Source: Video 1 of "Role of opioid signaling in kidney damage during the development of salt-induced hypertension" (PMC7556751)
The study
The authors ask how opioid receptor agonists act on podocytes, cells of the kidney's glomerular filtration barrier. They use glomeruli freshly isolated from Dahl salt-sensitive rats and from human kidneys, cultured human podocytes, and rats on a high-salt diet.

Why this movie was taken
It is part of the work on podocyte shape and the cytoskeleton. Live cells of an immortalized human podocyte line were imaged by scanning ion-conductance microscopy (hopping probe mode), in which a fine nanopipette maps the cell surface without any fluorescent label. Pseudocolor reports surface height (z-axis), not a protein; the colour scale is not given. Single panel. The film covers a control period, then acute application of BRL 52537, a kappa opioid receptor agonist; the printed label "BRL" marks frames with the drug. The dose for this movie is not stated (100 µM was used in other cell experiments). Each scan takes 4 min; the file repeats frames (475 frames, about 57 distinct), and no clock or scale bar is visible in the frames supplied.

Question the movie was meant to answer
What do the lamellipodia of a live podocyte do under control conditions, and does their behaviour differ after BRL is applied?

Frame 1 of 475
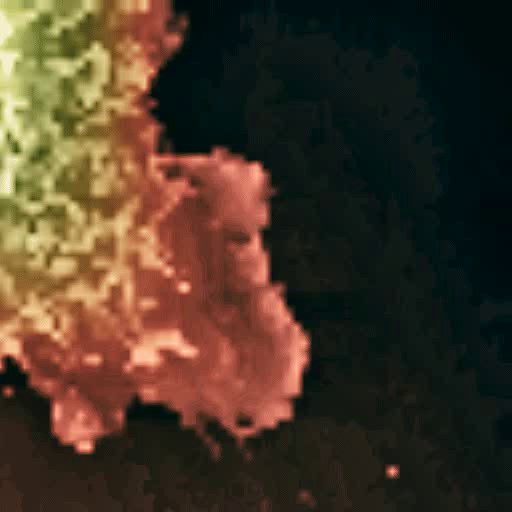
This podocyte has extended a broad, thin lamellipodium over its dish, while the taller cell body behind it carries a rough surface of folds and ridges. In the glomerulus, podocytes wrap capillaries with interlocking foot processes whose actin cytoskeleton helps maintain the filtration barrier; a cultured podocyte lacks that architecture, and its lamellipodium serves as a readout of actin control. In other cells, Arp2/3-branched actin, driven by Rac, pushes such sheets forward, while myosin contraction and adhesion turnover pull them back.

With no BRL label, this scan shows the control state. The sheet is low and fairly smooth, and parts of its free margin stand higher than the interior, probably where the edge ruffles or lifts off the substrate. The margin is uneven, with a notch-like low spot near the outer edge, short spikes that may be filopodia or retraction fibres, and a smaller separate lobe beside the main sheet. Surface height alone cannot identify actin or adhesions, and one scan cannot tell advance from withdrawal.

The experiment asks whether kappa opioid receptor activation, classically Gi/o-coupled and reported to raise calcium influx in cultured podocytes [PMC12448382], changes how that edge moves. Each scan takes 4 min, so faster ruffling will be missed or blurred.

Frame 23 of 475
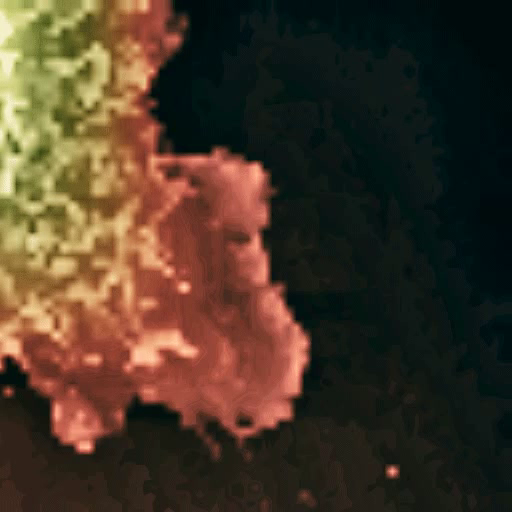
The podocyte shows no measurable change here, because this is the same control scan held on screen rather than a cell at rest. The lamellipodium's margin, the notch, the thin spikes, the side lobe and even the finest ridges on the cell body match in every detail. A live cell scanned again 4 min later would be expected to differ at least slightly, because membrane folds and actin-driven edges in cultured cells usually remodel within minutes.

The stillness therefore cannot be read as a stable, well-adhered lamellipodium, or as balanced protrusion and retraction. It gives a control reference shape against which the next distinct scan can show whether the edge advances, withdraws or ruffles before the agonist arrives.

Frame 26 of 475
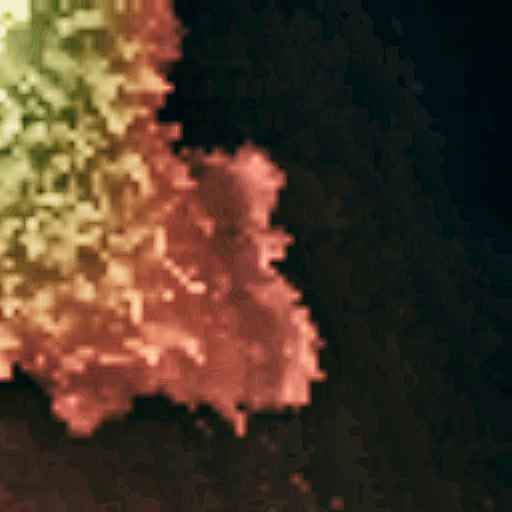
The podocyte is advancing the outer margin of its lamellipodium before any agonist, so it has a moving baseline. Along the lower part of that margin the edge now lies farther out by about 4% of the scan's width. A few small marks on the dish below did not move outward, so sample drift does not explain this advance; local branched-actin assembly probably does. The cell-body edge moved the same way by less than half as much, so some whole-cell movement may be included. Midway along the margin, the edge near the former low spot broke into a small knob flanked by indentations, which is local reshaping.

The lower margin appears to draw back, but the same dish marks shifted in that direction by about as much, so this is mostly drift rather than adhesion release. The side lobe shortened only slightly more than the drift, and one thin spike stands out below the sheet while others are reduced to dots. The cell body's folds also rearranged.

The abrupt switch supports the held-scan reading. The interval is probably one 4 min scan, so the order of these changes is hidden.

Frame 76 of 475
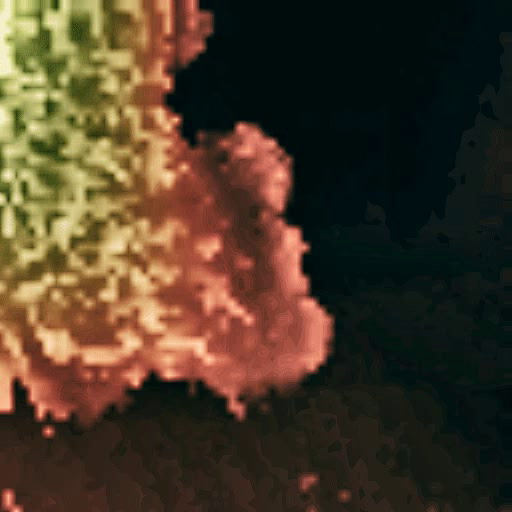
The podocyte opened a cleft in its lamellipodium and then largely closed it, still before any agonist, so local withdrawal under control conditions is reversible. First the marginal knob disappeared and its indentation deepened until the upper lobe nearly separated from the lower sheet, while a straight ridge across the sheet and the thin spike below both lengthened. By the next distinct scan the edge had filled most of that gap, the upper lobe reached farther and was rounder, the lower corner was smoother, and the ridge and spike had shortened.

Renewed branched-actin protrusion probably refilled the gap, with a raised rim over a lower trough suggesting ruffling or a lifted edge. The ridge may be a membrane fold or an underlying actin bundle. Taller surface also spread from the cell body toward the sheet, perhaps through cytoplasmic redistribution, though height drift could contribute.

The outer margin moved outward too, as did the cell-body edge. Small particles on the dish shifted the same way by roughly half as much or less, so drift explains only part of the advance, and some of it is probably movement of the whole cell.

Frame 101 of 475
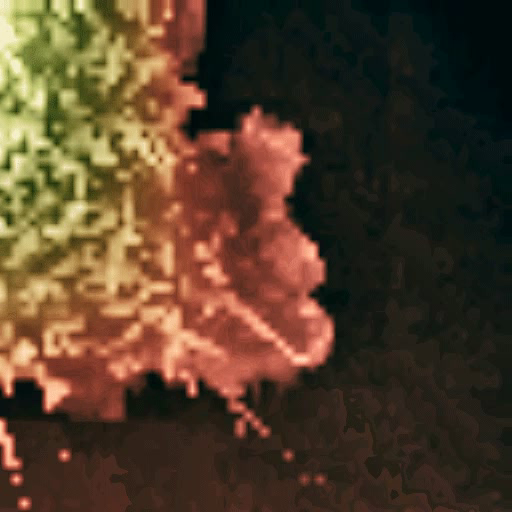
The podocyte, still without agonist, is protruding along parts of its outer margin while the lower corner stays in place. The middle stretch has bulged outward into a rounded lobe, the upper lobe has extended and become angular with short spikes, and indentations now separate the three lobes. Because the lower corner barely moved and the dish particles show no common shift, drift alone cannot explain this, so local branched-actin assembly is the likely driver.

The low trough behind the middle edge is narrower, as if the raised rim broadened or a ruffle folded back. The dish also reads higher, so small height gains are unreliable.

The straight ridge has lengthened again and now reaches the lower margin, and the thin spike below has extended too. Having shortened earlier, both appear to be short-lived structures. The ridge could be a fold under tension or lie over an actin bundle; the spike could be a filopodium rather than only a retraction fibre. Control behaviour therefore already includes patchy protrusion and fold turnover.

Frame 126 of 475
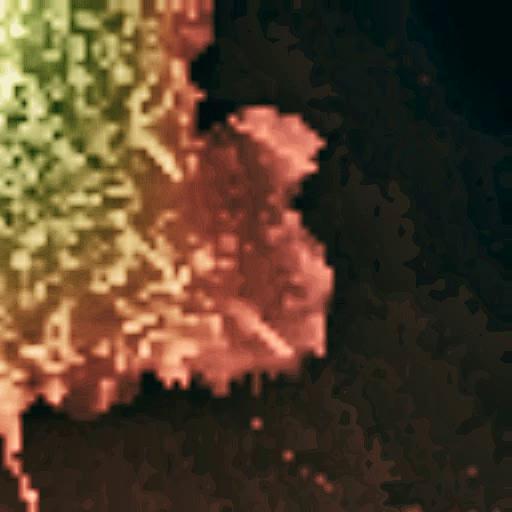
The podocyte, still without agonist, is advancing and withdrawing at neighbouring stretches of its lamellipodium, probably within one 4 min scan interval. The upper lobe pushed farther out behind a raised rim, the middle edge advanced slightly, and the indentation between middle and lower lobes filled. Meanwhile the rounded lower corner pulled back to an angular margin. These opposed movements cannot be drift; local branched-actin assembly and contraction with adhesion release probably drive them.

The sheet's trough became broader, shallower and studded with small bumps, perhaps membrane folds. The straight ridge shortened again, supporting rapid turnover.

The spike below the sheet is gone except for a dot near its former tip, while broken dots farther along that margin now read as one continuous strand. Correction: some "dish particles" may be partly detected thin fibres, which weakens their use as drift markers. The lost spike may therefore have retracted or merely escaped detection.

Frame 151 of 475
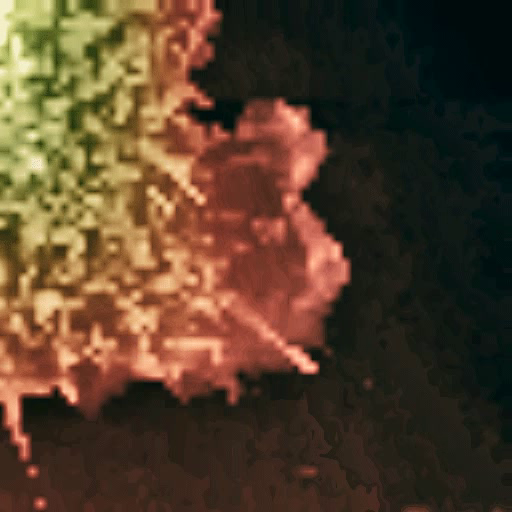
The podocyte, still without agonist, is pushing out the middle of its lamellipodium while the lower corner recedes and thins. The middle edge advanced behind a narrower raised rim, but the upper lobe's tip barely moved and became rounder, so uniform drift cannot explain the difference. Local branched-actin assembly probably drives the advance.

The straight ridge has lengthened for a third time and now projects past the withdrawn lower margin as a spike. That favours an underlying actin bundle, such as a microspike continuing into a filopodium, over a simple membrane fold, though the retreating edge also helped expose it.

Behind the upper lobe a curved ridge has appeared, and the trough is smoother, with its bumps reduced to a small cluster. The ridge may be a ruffle moving rearward, but its travel was not seen. Taller cell-body surface extends farther into the sheet, perhaps through cytoplasmic flow. The dotted strand vanished and the long spike below the cell body now ends in dots, supporting incomplete detection of thin fibres.

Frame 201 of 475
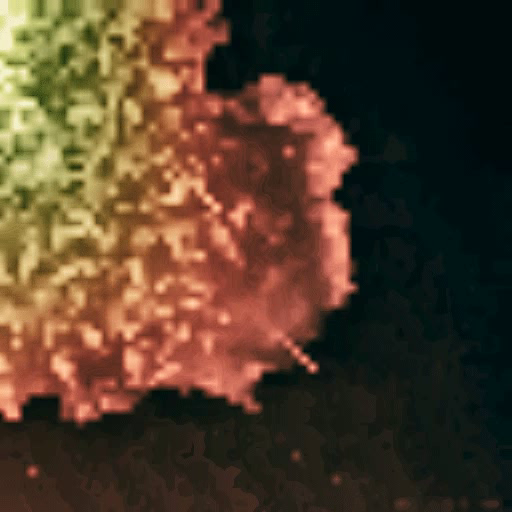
The podocyte, still without agonist, is smoothing its lamellipodium's outline by advancing mostly where the edge had lagged. The indentation between upper and middle lobes moved well outward, while the middle lobe's tip barely moved. In two steps, low membrane first narrowed the cleft between upper lobe and cell body, then a raised rim bridged it. Such unequal advance exceeds uniform drift and probably reflects local branched-actin assembly. The trough behind the rim reads lower, but so does the nearby dish, so thinning is uncertain.

The lower corner filled out, then receded again, while the spike's outer tip stayed nearly fixed. Correction: its latest apparent lengthening may reflect the sheet uncovering an adhered fibre, so a retraction fibre is again as plausible as a growing filopodium.

The curved ridge vanished by the next distinct scan, so it is short-lived, but rearward travel remains unproven. The long spike below the cell body shortened, then disappeared, leaving a dot near its former outer end; withdrawal or incomplete detection could explain this.

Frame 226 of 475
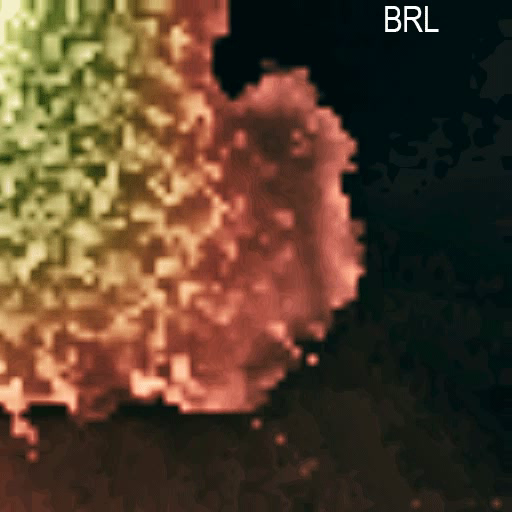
The podocyte is now in BRL 52537, and its lamellipodium is still extended, with no collapse or wholesale retraction. The middle edge moved outward and the upper lobe reached farther toward its free end, while the bridge between that lobe and the cell body was lost, reopening a notch. The lower margin filled in with low membrane. The cell covered somewhat more of the field than in the scan before, and both the gain and the loss lie within the range of the control steps, so a drug effect cannot be claimed yet. This is the first scan to carry the label, directly after the last control scan, so exposure has probably been short. Receptor signalling can begin within seconds to minutes, but solution exchange could itself disturb the edge.

The rim now slopes more gradually into a narrower trough, and the long ridge near the cell body has broken up, probably through actin and membrane-fold turnover. The sheet again covers much of the lower spike while its tip hardly moves, supporting an adhered fibre. Below the cell body, a strand again reaches a nearby dot, favouring incomplete detection over full withdrawal earlier.

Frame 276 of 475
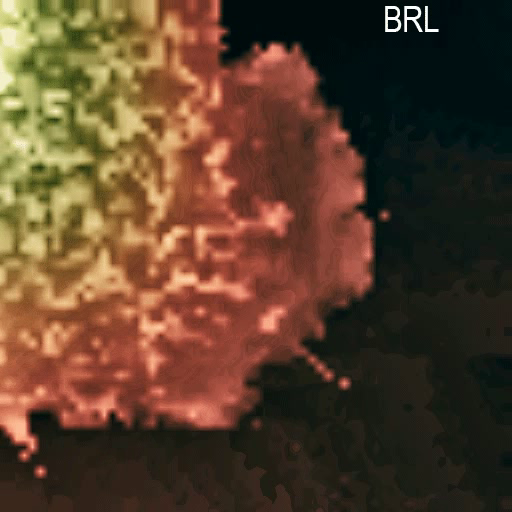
The podocyte in BRL 52537 is enlarging much of its lamellipodium while local withdrawal continues. The upper lobe advanced in both distinct scan steps, and low sheet filled the notch beside the cell body. The middle edge filled above its foremost point, then became blunt. Meanwhile, the concave stretch between middle and lower lobes first smoothed, then receded in the second step. Margins moved in different directions, so drift alone cannot explain this; branched-actin assembly probably drives advance, and contraction with adhesion release the withdrawal.

The raised rim became broader and less distinct, perhaps as the edge settled or a ruffle flattened. Tall folds near the lower margin gave way to flatter surface, possibly releasing membrane for spreading.

A longer dotted spike now crosses the withdrawn stretch, its tip farther out than the earlier dot. Correction: this weakens my fixed-fibre interpretation and makes filopodial growth or incomplete detection more plausible. Similar control-period remodelling still prevents attributing these changes to BRL.

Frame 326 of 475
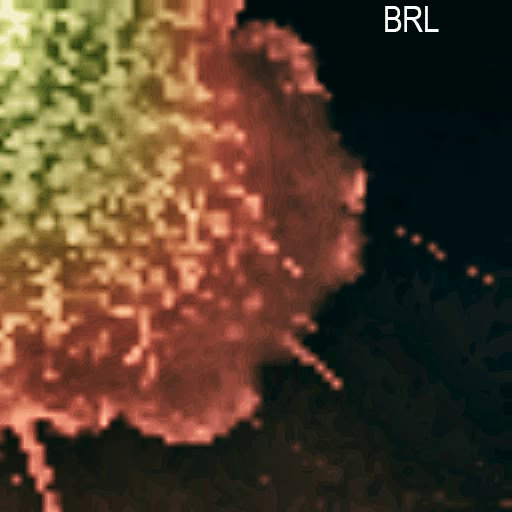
The podocyte, in BRL 52537, has stopped enlarging overall: its lamellipodium grows at its two ends while the middle stalls and turns back. Over two distinct scans the upper lobe kept advancing and the lower corner rounded outward, while the middle edge held, then drew back slightly, so the area the cell covers grew a little in the first step and lost about as much in the second. Because the dish hardly moved and the ends moved in opposite directions, drift cannot explain this; local branched-actin assembly probably drives both advances. Such a balance also occurred early in control, so it is not by itself a drug effect.

The raised rim has shrunk to patches along the middle edge, while the lower corner has gained one above a new trough, so ruffling or edge lifting probably moved there. The dish also reads lower, making thinning uncertain.

Thin processes are more prominent. A single dot beyond the middle edge became a dotted strand, which in the second scan reached farther out while its inner dots disappeared. The process below the cell body became a continuous, longer strand. Filopodial growth fits, but better detection of existing fibres could contribute, and the lost inner dots show that detection is incomplete. The diagonal spike's tip barely moved, so the continued growth I suggested is not supported. Longer strands are a possible drug-period difference, not proof of one.

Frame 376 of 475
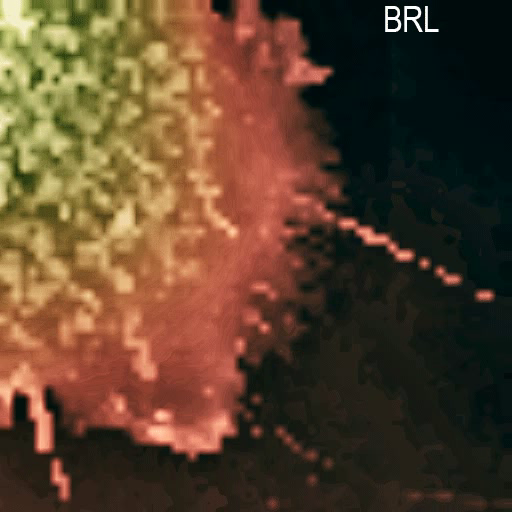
The podocyte, in BRL 52537, has turned from stalled growth to withdrawal along the outer margin of its lamellipodium. In the first step the middle edge drew back and its lower corner receded most, blunting the outline, although a narrow apron of low sheet filled the bend beside it; the dotted strand lengthened at both ends to reach the middle edge. By the next distinct scan much of the margin between the middle and lower lobes had broken into scattered points, the middle edge had drawn back to a ragged fringe, and the upper lobe had narrowed to a spike-bearing projection.

The remaining sheet became taller and smoother well beyond the dish's change, its trough nearly gone. Myosin contraction and adhesion release, gathering cytoplasm rearward, probably explain this; an edge fluttering between nanopipette approaches could also fray the fringe. The long strand now continues into the withdrawn margin, as a retraction fibre would, while the diagonal spike gave way to a fainter dotted line lower down.

The second step removed nearly 5% of the field, where no control step removed more than about 3%. This might be a kappa receptor effect, but one such step cannot establish that.

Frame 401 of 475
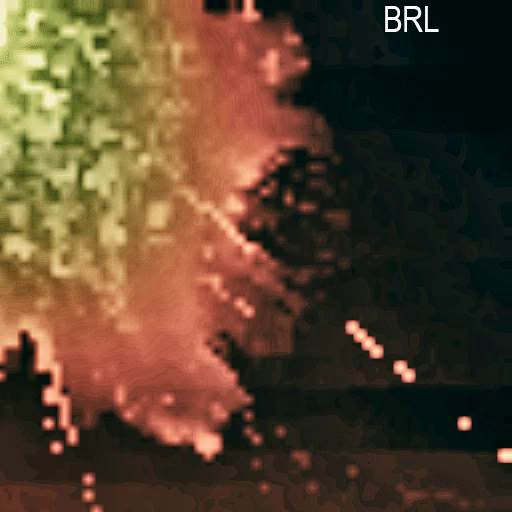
The podocyte, in BRL 52537, is concentrating withdrawal into a deep bay in its middle lamellipodium while still advancing elsewhere. The ragged middle edge has drawn far back, leaving scattered points and a tall inner rim. Just above, patchy fringe has filled into a rounded lobe. Below, low sheet again reaches outward, though a new cleft divides it from the narrower lower corner. The upper lobe has lost its long spike, and the margin beside the cell body has withdrawn. Faint dish marks hardly moved, so drift cannot explain the bay; contraction with adhesion release probably does.

A new diagonal ridge within the sheet lines up with the distant dotted strand, suggesting one actin bundle continuing outside the cell. Correction: the strand's steeper course weakens my fixed retraction-fibre reading, because a loose filopodium may have swung, or this may be another fibre.

Taller surface has spread from the cell body, perhaps with withdrawn cytoplasm. Persistent withdrawal makes a kappa receptor effect more plausible, but local regrowth argues against uniform collapse.

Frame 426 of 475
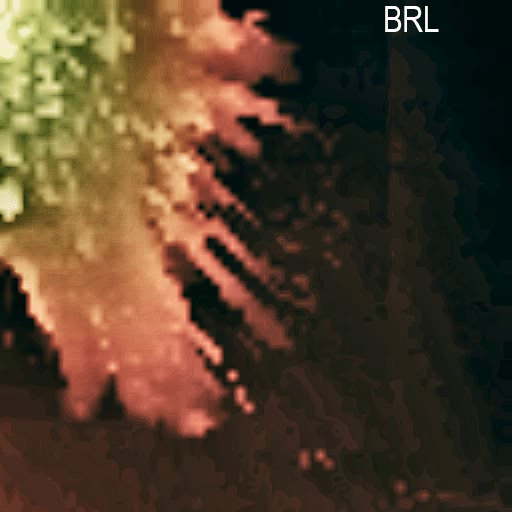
The podocyte, in BRL 52537, is withdrawing much of its remaining middle lamellipodium, leaving a fan of roughly parallel fingers. Several fingers still end close to the former edge while the sheet between them is gone, so they are probably retraction fibres left on adhesions rather than newly grown filopodia. They run nearly parallel to the earlier diagonal ridge, suggesting that pre-existing actin bundles resisted withdrawal. Dish marks beyond the lower lobe hardly moved, excluding bulk drift.

The lower lobe persists but has narrowed and forked, and the margin below the cell body has also receded. The lobe's surface is taller and smoother toward the cell body, as if contraction gathered cytoplasm inward; the tallest cell-body area shrank, so cell volume may be redistributing. The long distant strand is no longer detected.

Weaker Rac-driven protrusion, stronger RhoA–myosin contraction, perhaps calcium-linked, or both could cause this. The loss has grown with each of the last three scan steps and is now nearly three times the largest control loss, strengthening the case for a kappa receptor effect, though time, scanning stress or solution exchange remain alternatives in one cell.

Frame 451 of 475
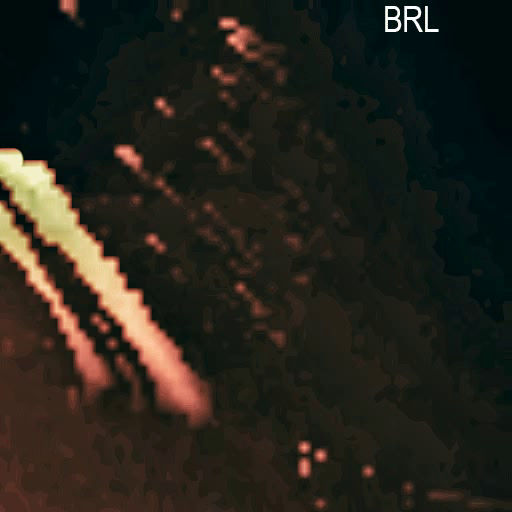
The podocyte, in BRL 52537, has now collapsed its lamellipodium and pulled its cell body out of view between two successive scans, within about 4 min if none was left out. What remains covers about 5% of the field, where the cell covered about 35% before. Two thick, straight strands end close to the two prongs of the former forked lower lobe and rise steeply toward the departed cell body. They are probably retraction tails, held at their tips by adhesions and stretched taut by actomyosin contraction. The cell may have rounded up or partly detached, but its body lies outside the scan. In HeLa cells, partial loss of adhesion triggers ROCK-dependent contraction that pulls off further adhesions and leaves retraction fibres behind as the cell rounds [PMC10165398]; such feedback could explain why slow edge loss ended so abruptly.

Dotted lines across the former footprint, some near the earlier finger ends, are probably retraction fibres or membrane left on adhesions. The particles beyond the lower lobe hardly moved, so stage drift cannot explain the loss.

The local regrowth of earlier scans did not last. The collapse comes nine scan steps after the first BRL scan, about 36 min at one scan per 4 min. That fits a delayed kappa receptor effect through contraction, weaker protrusion or both, but injury, scanning stress or spontaneous detachment remains possible in one cell.

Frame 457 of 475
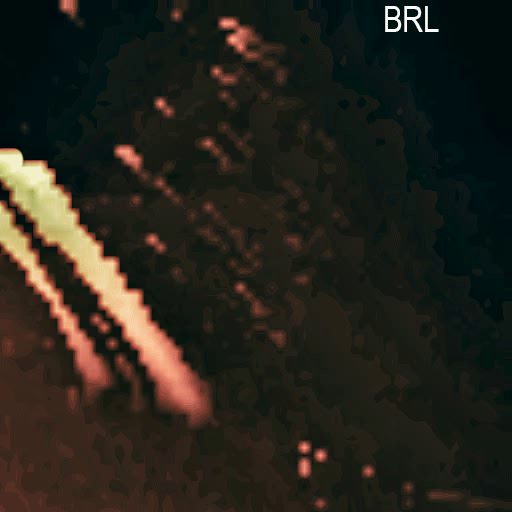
The collapsed podocyte shows no further change, because the same scan is still being held. The two thick strands, the dotted remnants across the former footprint and the particles beyond them all match, and the faint differences in the dish are no larger than compression noise. Their persistence therefore does not show that the strands are stably adhered, or that withdrawal has stopped. Their straightness still suggests tension between distal adhesions and the departed cell body, but height data cannot measure that force.

The delay before collapse, after several scans of mixed growth and stalling and then mounting withdrawal, would fit slow downstream cytoskeletal remodelling by kappa receptor signalling, but also cumulative scanning stress or injury.

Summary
A podocyte's lamellipodium is a thin sheet. In other cells, branched actin pushes such sheets outward, while myosin contraction and adhesion release pull them back. In control (frames 1–225), neighbouring stretches advanced and withdrew between scans, clefts opened and refilled, and a straight ridge repeatedly lengthened and shortened. Gain outweighed loss: the cell covered about 38% of the field at first and 44% in the last control scan. The cell-body edge moved outward too, so whole-cell movement contributed; marks on the dish moved too little in that direction for drift to explain it.

BRL is labelled from frame 226. The cell kept enlarging, to about 50% of the field by frame 301, then stalled through frame 351 as the middle edge began to draw back. By frame 376 the edge had frayed and withdrawn; a deep bay (401) and a fan of fingers (426) followed. By frame 451 only two thick strands and dotted remnants remained, about 5% of the field, and frame 457 is the same held scan.

The file contains 19 distinct scans, each held for 25 frames: nine control and ten in BRL. At one scan per 4 min, broad withdrawal appeared about 24 min and collapse about 36 min after the first BRL scan. If scans were left out of the film, as the figure of about 57 would imply, both delays are longer.

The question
The movie answers this partly. The control half is clear: lamellipodia persist, remodel locally and reversibly, and slowly gain ground. Behaviour also clearly differs late in BRL. No control step lost more than about 3% of the field; the last four BRL steps lost about 5, 6, 8 and 30% despite brief local regrowth, ending in loss of the sheet and of the cell body from view.

Whether BRL caused it remains open. This is one cell, without vehicle, antagonist or washout, and collapse came late enough for scanning stress, injury or spontaneous detachment to contribute. Some outside evidence favours the drug: in another study using this method, the edge of an untreated human podocyte steadily gained area over about 70 min of scanning [PMC8122765], and a commentary reports that BRL 52537 raised calcium influx and reduced podocyte surface area, with effects linked to TRPC6 channels [PMC12448382]. Height alone cannot separate weaker protrusion from stronger contraction.

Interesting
1. The podocyte kept growing in BRL at a rate like that of control (226–301), stalled (326–351), and only then withdrew. This could reflect slow downstream signalling, or gradual damage unrelated to the receptor. I am sure of the sequence, unsure of the cause. Test with vehicle, a kappa antagonist, dose series and a viability dye, with calcium and RhoA reporters.

2. The sheet became taller and smoother as its edge withdrew (376–426). Contraction may gather cytoplasm inward, or swelling may unfold membrane. I am fairly sure of the change, unsure of its mechanism. Test by measuring cell volume and membrane tension, with and without myosin inhibition.

3. The fingers ran nearly parallel to an earlier ridge, and the final thick strands ended near the forked lobe's prongs (401–451). Pre-existing actin bundles and strong adhesions may decide which parts resist withdrawal. I am moderately confident in the alignment, less in this explanation. Test by imaging LifeAct and paxillin alongside height, then cutting strands by laser to see whether they recoil.

